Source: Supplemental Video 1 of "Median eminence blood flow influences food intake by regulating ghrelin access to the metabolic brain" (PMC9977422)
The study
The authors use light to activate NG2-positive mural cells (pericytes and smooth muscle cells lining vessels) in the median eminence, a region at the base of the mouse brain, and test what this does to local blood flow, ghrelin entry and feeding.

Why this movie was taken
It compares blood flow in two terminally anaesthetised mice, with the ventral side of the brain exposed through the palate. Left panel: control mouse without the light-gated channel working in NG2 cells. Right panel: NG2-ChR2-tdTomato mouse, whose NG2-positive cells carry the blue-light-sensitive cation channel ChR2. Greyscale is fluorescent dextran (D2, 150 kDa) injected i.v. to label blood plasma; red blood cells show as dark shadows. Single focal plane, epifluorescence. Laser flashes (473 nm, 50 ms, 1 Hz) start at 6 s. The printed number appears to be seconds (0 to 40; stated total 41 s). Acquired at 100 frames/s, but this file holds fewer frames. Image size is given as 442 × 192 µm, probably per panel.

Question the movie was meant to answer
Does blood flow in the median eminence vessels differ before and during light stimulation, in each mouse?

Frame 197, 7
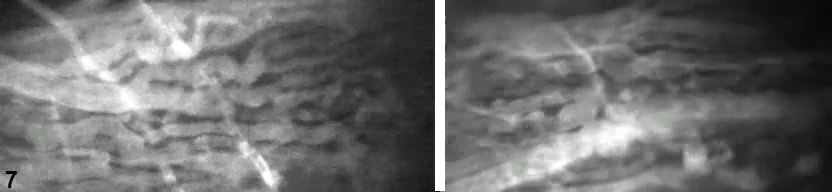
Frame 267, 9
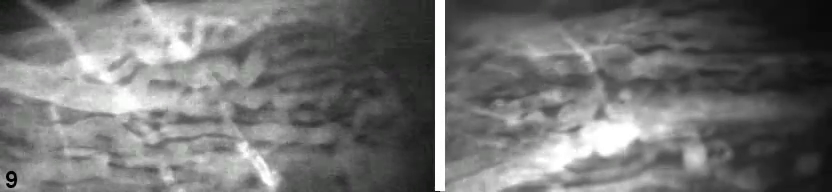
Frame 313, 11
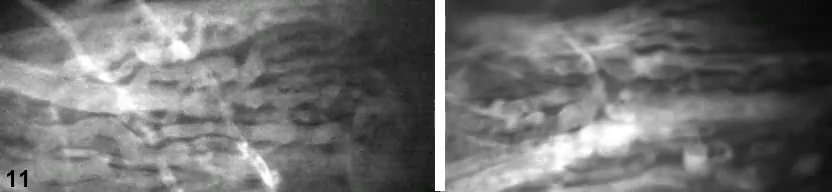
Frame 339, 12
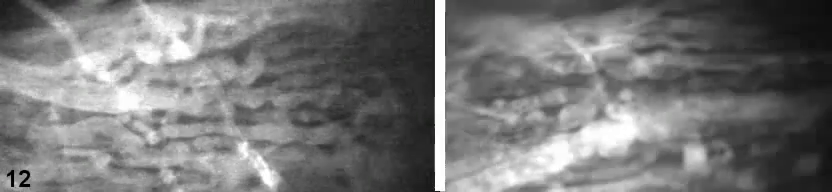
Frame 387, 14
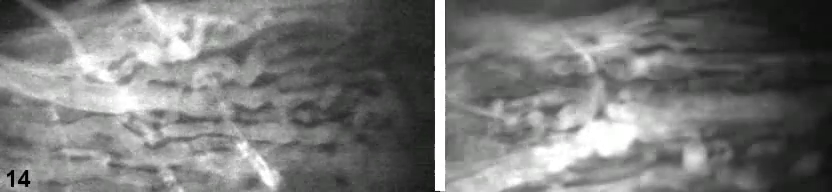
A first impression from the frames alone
A train of 1 Hz flashes is turned into a flow rhythm of about 5-6 s, with repeated stalls and recoveries. Red cells in the row nearly stop around 7-9, 13, 18, 23-25, 28-30 and 34-36 s and slow again at 40 s, with faster flow between. The background predicts a change in flow but no slow rhythm at about one fifth of the flash rate. Possible causes (inference): contraction and relaxation cycles of depolarised mural cells, for example calcium store cycling or electrical coupling; pressure building until it overcomes a constriction; light-induced vasomotion; slow or gasping breaths under terminal anaesthesia; or a beat between the 1 Hz light and a breathing rhythm near 0.8 or 1.2 Hz. The 6 s baseline holds barely one cycle, so a rhythm that existed before the light cannot be fully excluded.

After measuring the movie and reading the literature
Steady light flashes make capillary flow stop and restart
In one of two recordings from mice whose vessel-wrapping cells respond to light, once-a-second flashes made blood in small vessels at the base of the brain almost stop and recover six times in about 30 seconds, roughly every five seconds; the other recording and the control mouse did not show this, and the cause is untested.

Median eminence capillaries carry gut hormones to feeding neurons, and the paper reports that driving NG2 mural cells with 1 Hz blue flashes lowers flow there. The first reader saw something finer: repeated stopping and restarting. It is present in 1 of 2 ChR2 recordings and not in the one control panel.

The tests that would settle the cause (pressure, breathing, calcium, other flash rates, a long baseline, more mice) cannot be run here. The one that could, vessel width over time, came out mixed: among 126 cross-sections there is no common narrowing during stalls (mean r -0.02), with more than chance both narrowing and widening.

What is seen is solid. Along the row beside the trunk, red-cell streaks are too fast to follow for 6 s, then collapse into near-stationary bands that break up and return. Six complete stalls centre on 8.6, 13.2, 17.4, 23.0, 28.6 and 34.6 s, mean spacing 5.2 s, and survive thresholds from 0.55 to 0.75 on one line, less cleanly on its neighbour. Flow reverses once, at 27.5-29.2 s. Of 173 textured blocks, 136 share the phase; the rounded loop does not. Image shift, compression and aliasing are unlikely causes.

The stalls follow the light: they start about 1.2 s after the first flash, and none of 336 overlapping 5.3 s windows after light is as stall-free as the baseline. A rhythm hidden at normal flow and unmasked by slowing is not excluded.

Regularity is weaker. Flow indices reach p of about 0.01-0.05 against red noise and one vessel fails at 0.61; one vessel's plasma-bright episodes reach 0.0014 but it was picked after inspection. Video S2 collapses once and keeps creeping, with less slow modulation than any comparable stretch of the first movie.

My preferred reading, at about 45%, is evoked vasomotion: upstream closure and reopening. It is inference. Pressure build-up, an unmasked systemic rhythm and a beat with ventilation remain open; Methods give no ventilation rate.

Figure 2 cannot show the rhythm, since velocity was sampled every five minutes, and the text does not report it. The nearest paper already saw light-evoked stalls with occasional speeding in cortex, and spontaneous arteriolar vasomotion at 0.14-0.22 Hz stops capillary flow in muscle. What remains new is roughly regular, field-wide repetition in the median eminence, in one recording. The authors' original 100 frames/s data with physiology traces would decide it.

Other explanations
1. Passive pressure build-up and breakthrough at a constriction, or red-cell jamming (~22%). For: reversal and plasma-bright gaps. Against: in phase over 136 of 173 blocks; Video S2 creeps slowly without instability.
2. A systemic slow rhythm (ventilation, gasps, blood pressure) unmasked once flow is low (~20%). For: many vessels together; tissue motion and brightness also wander after light. Respiration was controlled by tracheotomy and heart rate monitored, but no trace or rate is given. Against: motion correlates only weakly with stalls (|r|<=0.47); absent in Video S2 although flow is low there. The short baseline excludes equal stalls before light, not a hidden rhythm.
3. Beat between 1 Hz flashes and a ~0.8/1.2/1.8/2.2 Hz rhythm (~8%). Not testable: one flash rate, 12 Hz sampling, no clear breathing line in baseline motion. The same flash rate gave no rhythm in Video S2.
4. Imaging, codec or aliasing artefact (<3%).
5. Real but irregular stalls that only look periodic: chance of the regularity ~15-20%, overlapping with the above (AR(1) p 0.012-0.05, one vessel 0.61).

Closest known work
Nearest: PMC7201096 (opened): ChR2 stimulation of cortical pericytes cuts red-cell velocity by 42%; in some capillaries flow 'also stalls and occasionally speeds up, possibly due to backlogged pressure'. Same: light-evoked stalls and recoveries. Differs: cortex, no rhythm in the passages read. What is left as new: roughly regular repetition (~5 s), in phase over much of a field, in the median eminence.
PMC6345695 (opened): hamster muscle arterioles oscillate at 0.14 and 0.22 Hz; an order 3 arteriole closes each cycle and capillary flow ceases downstream; flow direction often changes in arcading arterioles. Same rhythm range and flow pattern; spontaneous, in muscle.
PMC4188025 (opened): mouse ear arterioles, calcium-linked vasomotion up to 0.25 Hz, spontaneous.
PMC10942987 (opened): mouse brain arteriole vasomotion 0.13-0.15 Hz, spontaneous.
PMC9259887 (opened): similar optogenetic preparation in pancreatic islets, 1 Hz for 10 s; slowing and recovery, no rhythm in passages read.
PMC10771846 (opened): optogenetic mural-cell control of brain flow; keyword pass found no oscillation or stall.
PMC3191278, PMC7418934 (abstracts only): depolarised or agonist-driven arteries oscillate ex vivo.

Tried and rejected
Rigid motion, codec freeze, aliasing. Rounded loop as partner: no 0.18 Hz peak, weakly opposed. Trunk rhythm: none resolvable. Row brightness as independent proof of periodicity: p=0.43; neighbouring bright segment p=0.38. Bottom vessel flow index: p=0.61. Common diameter rhythm: visual profiles inconclusive, then quantified in 126 sections, mean r -0.02, mixed narrowing and widening. Link of bright episodes to stalls: only r=0.43 at +0.7 s. Breathing or heart line in motion spectra: not resolved. Control rise at ~38.5 s: single event with a brightness dip, probably motion or focus. Rhythm in Video S2: absent, modulation below every comparable stretch of the first movie.

